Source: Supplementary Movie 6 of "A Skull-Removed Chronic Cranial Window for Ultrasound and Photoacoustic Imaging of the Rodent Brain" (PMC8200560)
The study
The authors remove the top of the skull of mice, suture the scalp back over the brain and let it heal, then test this hidden window with ultrasound and photoacoustic imaging, which detects ultrasound produced when tissue absorbs laser pulses.

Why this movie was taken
It is one of six functional movies (midbrain or hindbrain plane; no, left or right forepaw stimulation). Here a window mouse under light isoflurane (1%) has its right forepaw nipped with tweezers. Single panel: one coronal plane, labelled hindbrain, recorded with a ring of ultrasound detectors and 850 nm light. Grayscale is the structural photoacoustic amplitude; the black-red-yellow-white overlay is the fractional signal change (ΔPA/PA, 0 to 16%) relative to images without stimulation, used as a readout of blood-related change. No fluorescent marker is mentioned. Laser pulses at 10 Hz; frames with breathing motion were removed. No clock is printed, and the stimulus time and which image side is the animal's left are not stated. Scale bar 3 mm.

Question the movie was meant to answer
Does the photoacoustic signal in this plane change when the right forepaw is stimulated, and if so where and how does it vary over time?

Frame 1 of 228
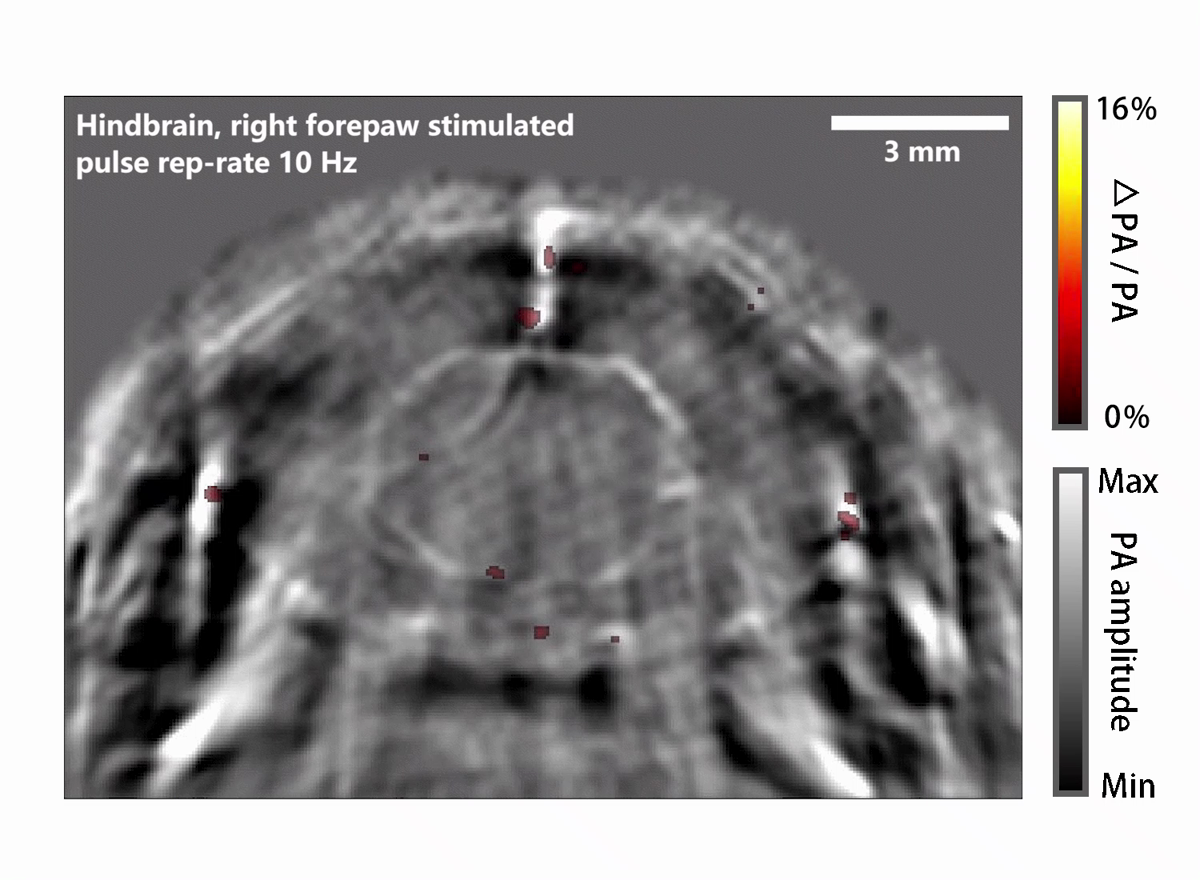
The system is the coupling between nerve activity and blood supply in a lightly anaesthetised mouse brain. At 850 nm haemoglobin is a major absorber, and its oxygenated form absorbs more than its deoxygenated form, so a rise in ΔPA/PA can mean more blood, better-oxygenated blood, or both; it does not report neuronal firing directly. The healed scalp arches over the brain where bone was removed. The strong midline signal is probably a large dorsal venous sinus with a deeper vein, and the thin curved outlines below it probably mark vessels and surfaces around the deeper brain, with strongly absorbing tissue on both flanks.

A forepaw nip excites touch and pain fibres. From other work, these feed the same-side dorsal column nuclei and cerebellum, then the opposite thalamus and somatosensory cortex. Active neurons and astrocytes signal arterioles to dilate, and blood flow rises over about a second or more. A nip can also raise arousal and blood pressure, changing vessels more widely.

For now the brain shows no organised response: only a few small, low-percentage patches appear, on the midline vessel, near the lateral ones and at the base, with almost none in brain tissue. This looks like resting vascular fluctuation or noise, although the stimulus time is unknown.

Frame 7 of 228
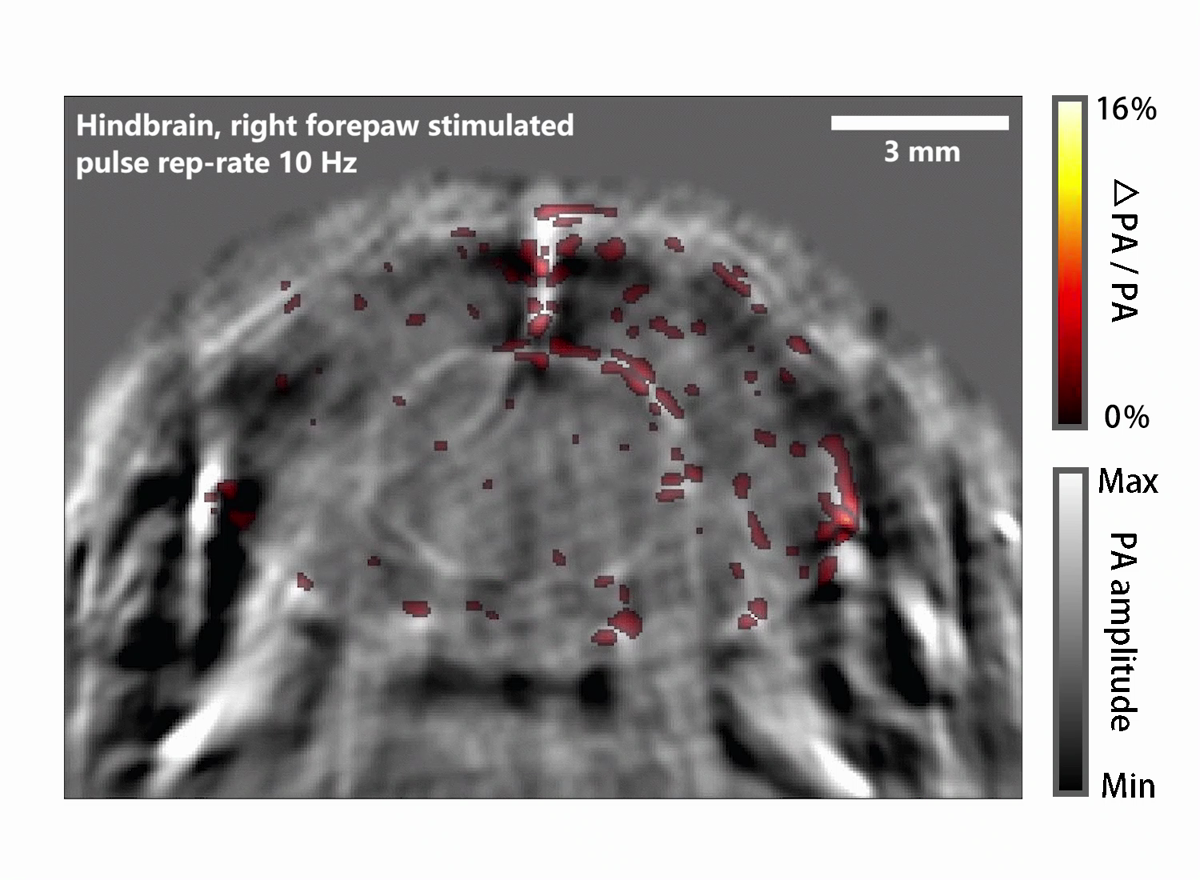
The vasculature now shows a widespread rise in ΔPA/PA, much stronger in one half of the head. The patches no longer look random: they follow the midline vessels, run from there along the curved outline over the deeper brain on that side, and cluster at the brain base. The strongest rise, roughly 9%, lies on that side's lateral vessel. Its partner across the midline gains about 4%, mainly beside its lumen, although the overlay stops partway across that vessel. Small spots also dot the tissue between, while the deep core stays nearly quiet.

More blood, or better-oxygenated blood, would fit this pattern. In the paper's unstimulated recording of this plane, changes stay below about 2% without this one-sided rise, so it exceeds the resting fluctuation recorded there. In the companion midbrain recordings the favoured half switches with the nipped paw. That ties the side to the stimulus but not to a mechanism, because paw withdrawal could also tilt the head.

The gains lie about equally on opposite flanks of the vessels, which fits fuller vessels better than a simple sideways shift. They reach only the inner margin of the scalp, where brain-surface vessels may contribute. Persistence and spread into brain tissue would favour neurovascular coupling.

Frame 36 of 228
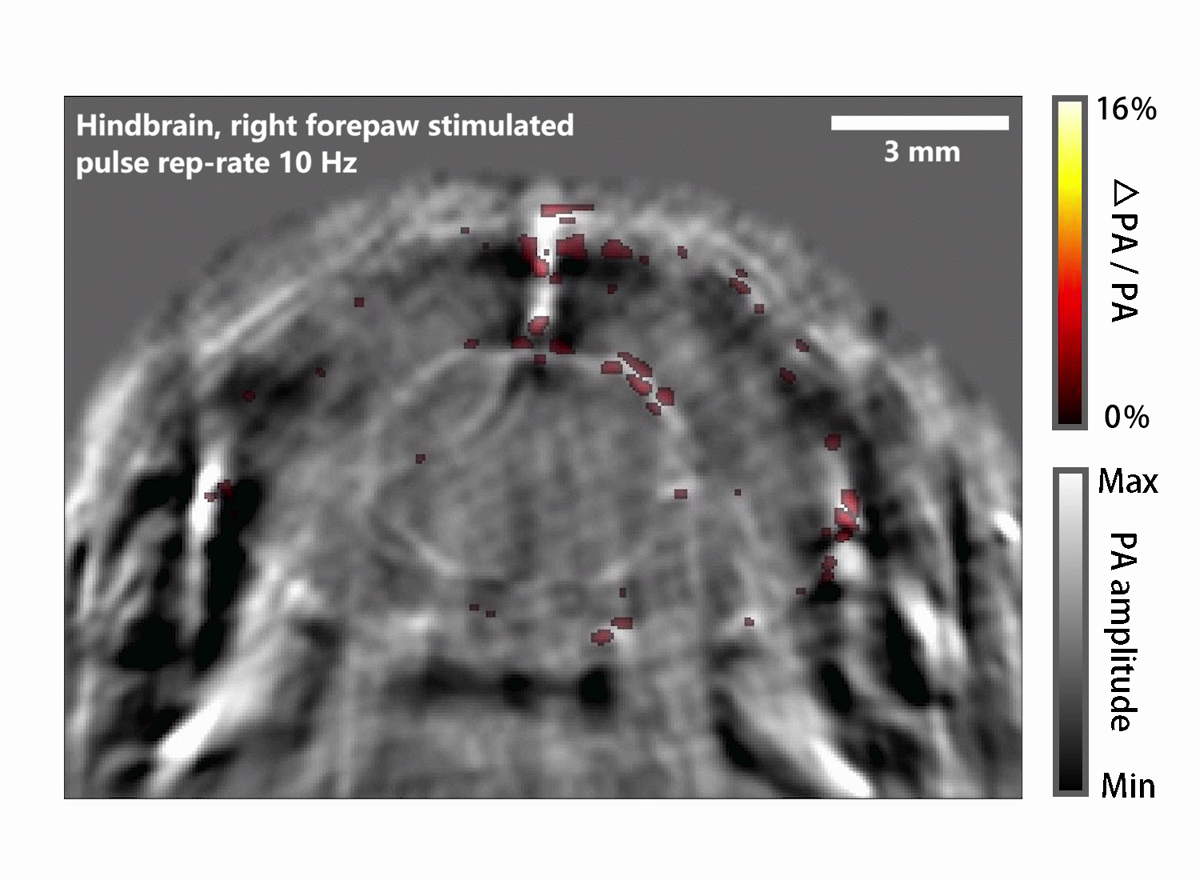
The vasculature does not build a sustained response over this interval. Its rise shrinks by about two-thirds to frame 12, swings at an intermediate level, falls to about a tenth by frame 31, then partly returns now at the same sites: the midline vessels, the outer curved outline on one side, that side's lateral vessel and the base. The scattered spots in brain tissue have mostly gone, and the deep core remains quiet.

The swings change from one image to the next, about a tenth of a second when no breathing frame was removed. In anaesthetised mice, whisker-evoked blood volume takes about a second just to reach a tenth of its peak (PMC4517464), so local neurovascular coupling alone would not switch this fast. Vessels millimetres apart rise and fall roughly together, so they probably share a driver, such as a blood pressure or heartbeat fluctuation, or residual head movement. Patches still line both edges of the curved outline; a simple shift should raise one edge and lower the other, so widening, fuller filling or blur fits them better.

These fast swings are not in themselves a response to the nip. They far exceed the unstimulated recording of this plane, however, so the nip may still have contributed.

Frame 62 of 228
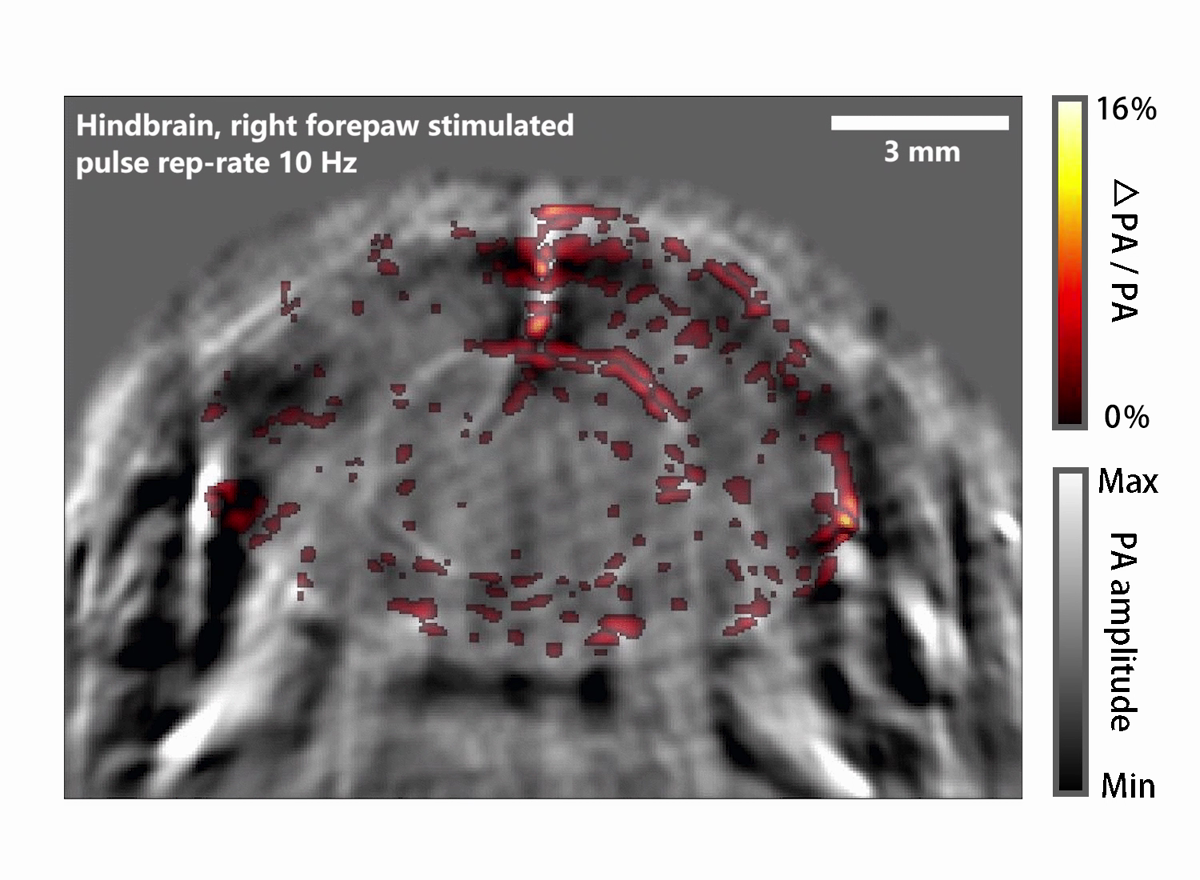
The vasculature first falls almost quiet, then climbs in uneven steps to its broadest, strongest ΔPA/PA rise so far. Through the lull only the midline vessel keeps a low rise, centred in its lumen, so its blood volume or oxygenation may really have shifted a little. A first return at frame 54 spans the midline, curved outline, favoured lateral vessel and base, then halves at 56. The rise resumes at 59, and by 62 it covers more than twice the area seen at frame 7, with the midline near 11% and the favoured lateral vessel near 12%. It remains stronger in the same half, and the deep core is still sparse.

The whole climb takes only three image steps. Dilation driven by local neurons should favour particular tissue and build more gradually, so a head-wide driver, such as a pressure surge after the nip, pulse or movement, fits better. The gains lie almost equally on opposite flanks of the vessels, as an increase in signal strength would give and a simple head shift would not. The opposite lateral vessel does brighten mainly beside its lumen, but the overlay ends partway across it and the dark band there may be a reconstruction lobe of the vessel, so this is not clean evidence of displacement.

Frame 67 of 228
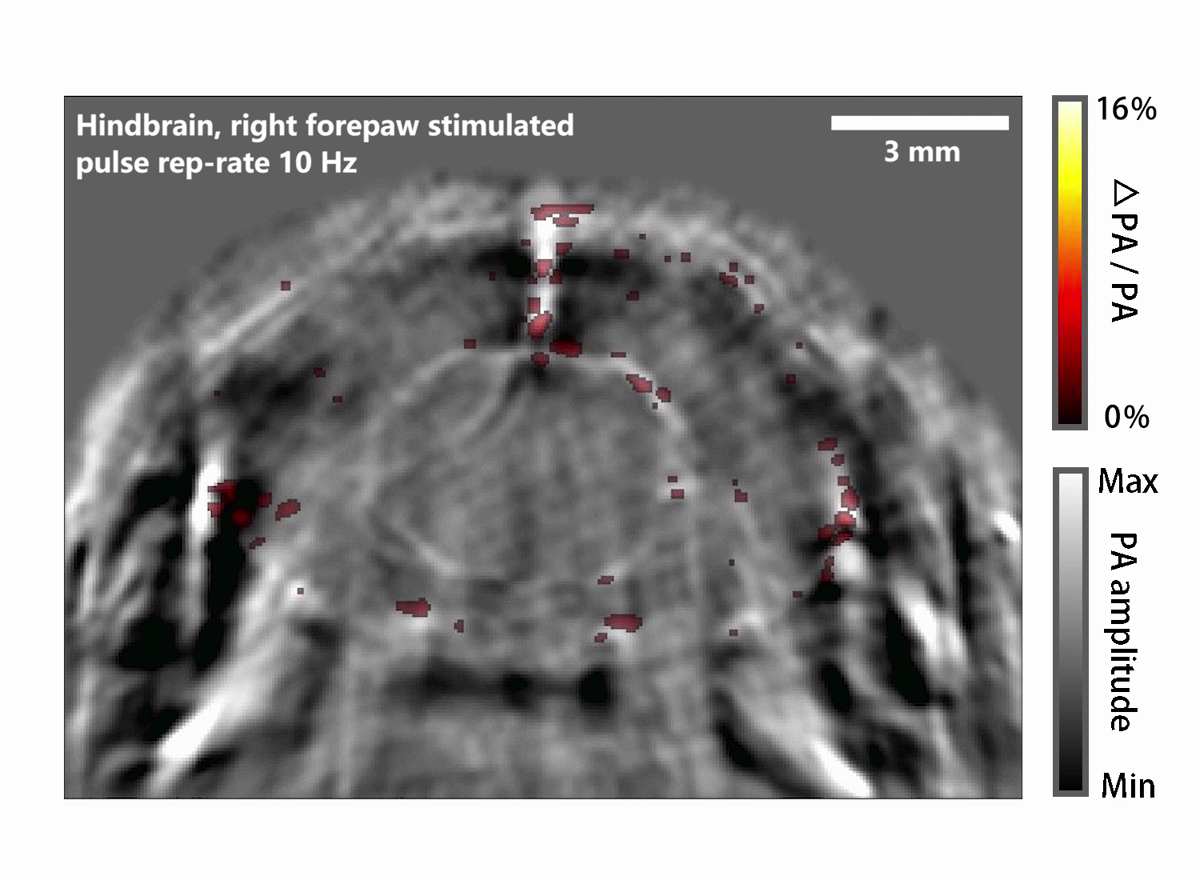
The vasculature gives up its broad rise almost as quickly as it gained it. By frame 65 many spots in brain tissue and at the base have faded, while the midline vessels, curved outline, scalp margin and one lateral vessel still hold a weaker rise. Two frames later only low remnants persist, mainly on the midline and lateral vessels and at the base.

This order probably does not mean that tissue recovers before vessels: one shared signal falling below a display threshold would lose its weakest sites first. Each image is held for two or three frames, so the climb from frame 59 and the fall to 67 span only three image steps, about 0.3 seconds at 10 Hz plus any removed breathing frames. In other rodent studies, neurovascular responses to a brief stimulus usually take several seconds to decline. The brief, head-wide time course therefore fits a short pressure or pulse fluctuation, or residual movement, better than neuron-driven dilation. The return to the same sites also shows no lasting displacement, and no brain region keeps a distinct response.

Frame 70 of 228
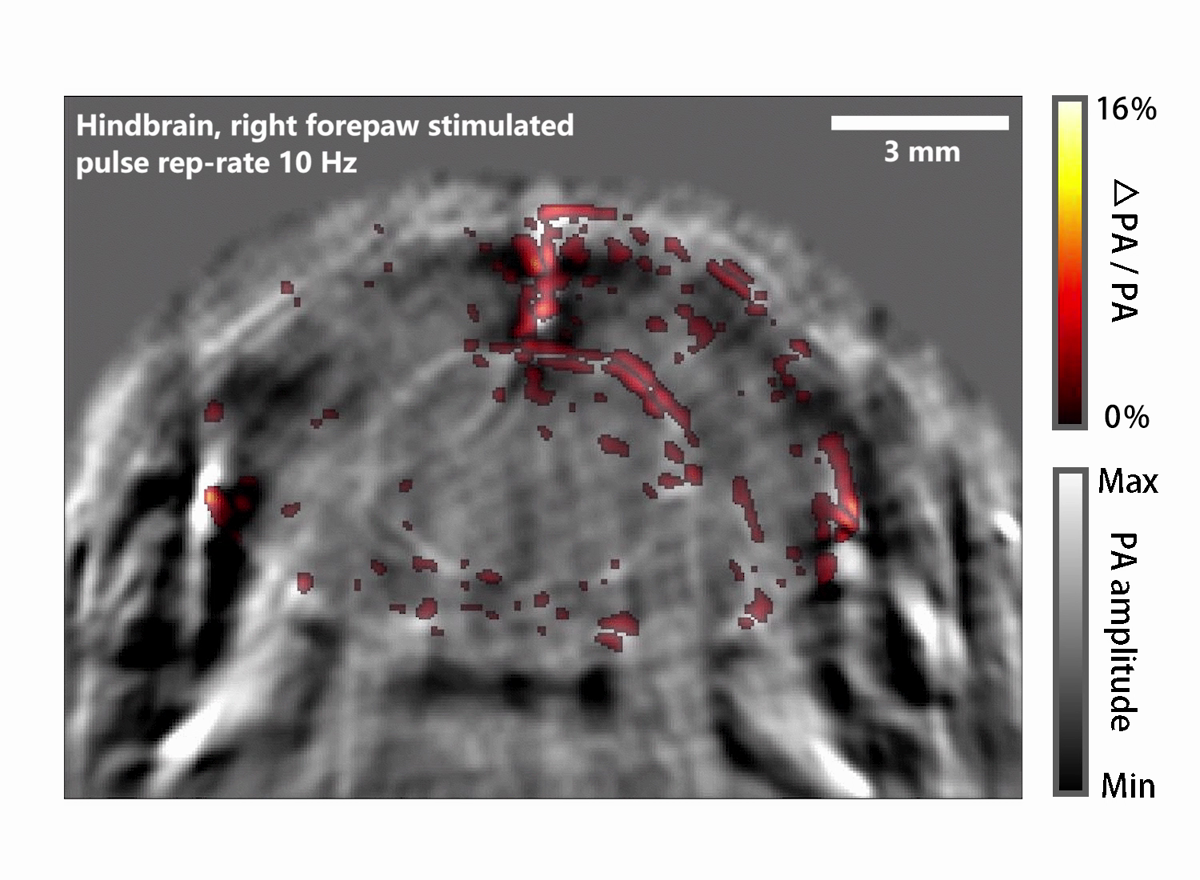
The vessels of the head share a second broad rise in ΔPA/PA in the very next image, so the signal is recurring rather than settling after a single response. It returns to the same sites and mostly the same half: midline vessels, outer curved outline, scalp margin, that side's lateral vessel and scattered spots at the base. The opposite lateral vessel now joins strongly, reaching about 11% on the vessel itself, so the usual asymmetry does not hold at every site. The deep core stays sparse, and no brain region leads.

The peaks at frames 62 and 70 are only three images apart, about 0.3 seconds if no frames were removed. Lightly isoflurane-anaesthetised mice breathe about 80-90 times a minute (PMC10769950), roughly every 0.7 seconds, so breathing fits only if frames are missing between. A heartbeat near 500 per minute (PMC4423852), sampled at 10 Hz, would appear as a slower swing and is another plausible driver.

The midline rise fills much of the lumen but also runs along one flank, so blood volume change and slight displacement may both contribute there. Neuron-driven dilation would be unlikely to switch off and on this fast.

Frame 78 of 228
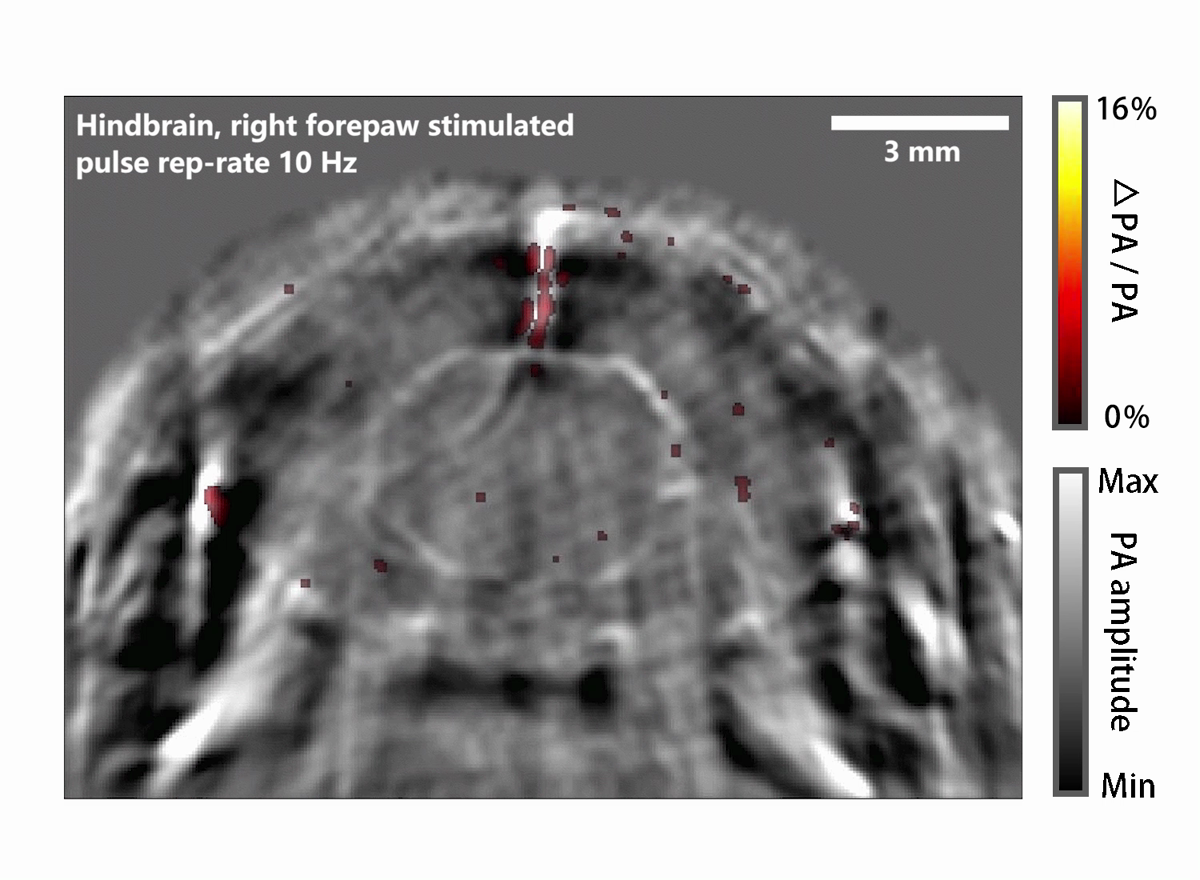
The brain's vessels lose the second head-wide rise much as they lost the first, so they still show no sustained response to the nip. ΔPA/PA strengthens slightly to frame 73, most clearly at the upper midline, the favoured lateral vessel and the base, while the opposite lateral vessel stays near 11%. By frame 77 the basal and tissue spots have mostly gone, and one frame later the curved outline and favoured lateral vessel are almost quiet too.

Arteriolar muscle takes seconds to relax and regain tone, so a loss within two images is too abrupt for neuron-driven dilation alone. A pulse or pressure fluctuation, head movement, or a jump across removed breathing frames explains it better; the overlay does not say which.

Low signal persists along the midline vessel, partly in its lumen, and at the opposite lateral vessel. As in the earlier lull, the midline vein may carry a slower change in blood volume or oxygenation, separate from the brief swings. However, its remnant also touches the vessel edges, so slight displacement remains possible.

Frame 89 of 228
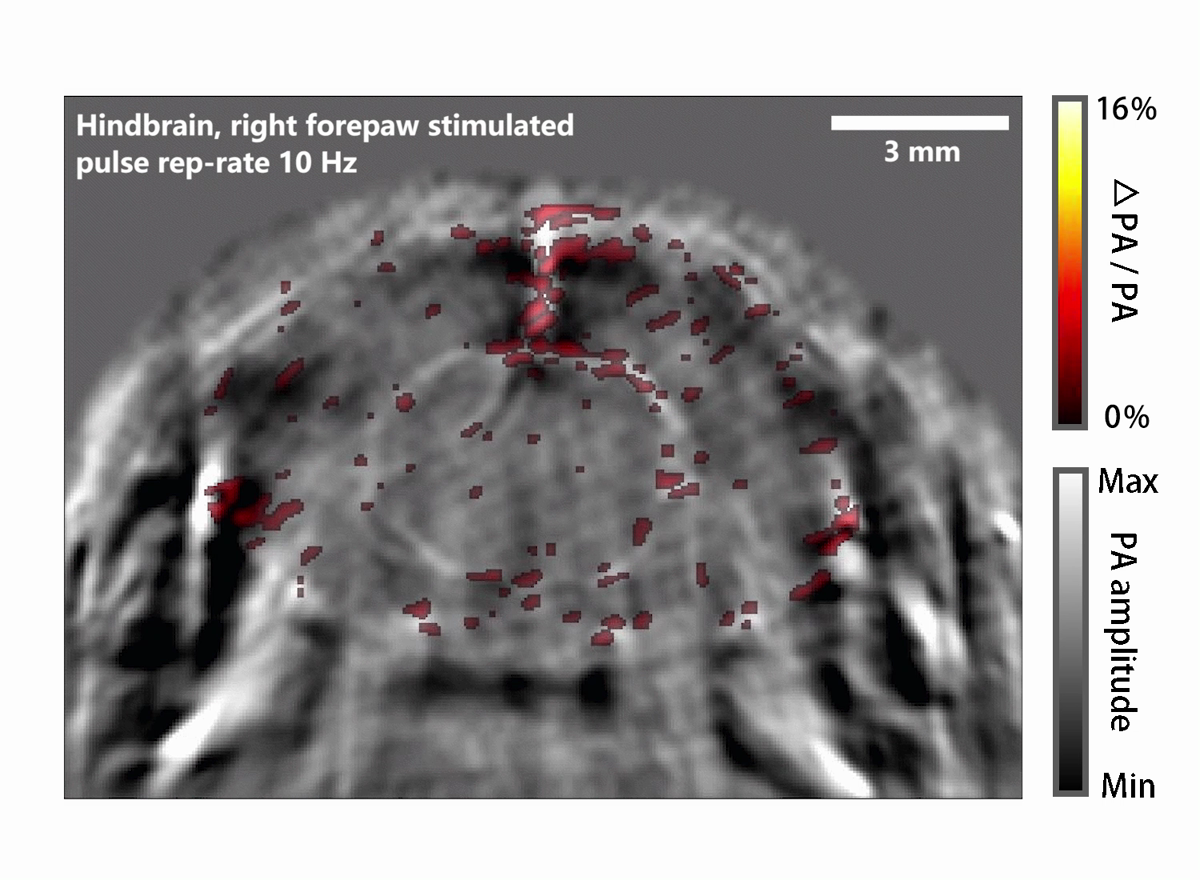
The head's vessels nearly return to baseline, then share a third abrupt, widespread rise in ΔPA/PA, so the nip still has no distinct, sustained brain response. The midline vein keeps a low rise within its lumen through frame 83, which shrinks to a small spot by frame 85. That gradual fade fits a small, passing change in venous blood volume or oxygenation better than the brief swings do.

Between frames 87 and 89 the rise reappears together at the midline, scalp margin, outer curved outline, both flanks and base, with the deep core sparse again. Much of it borders vessels, filling gaps beside the midline vein and lying next to the opposite lateral vessel. Across the plane, though, opposite flanks of vessels gain about equally. A simple head shift would raise one set of flanks and spare the other, so a shared change in blood filling or signal strength is the likelier cause, with local movement possibly adding to it.

This rise follows the last peak by six images, twice the spacing of the previous pair, so the swings do not keep a regular rhythm.

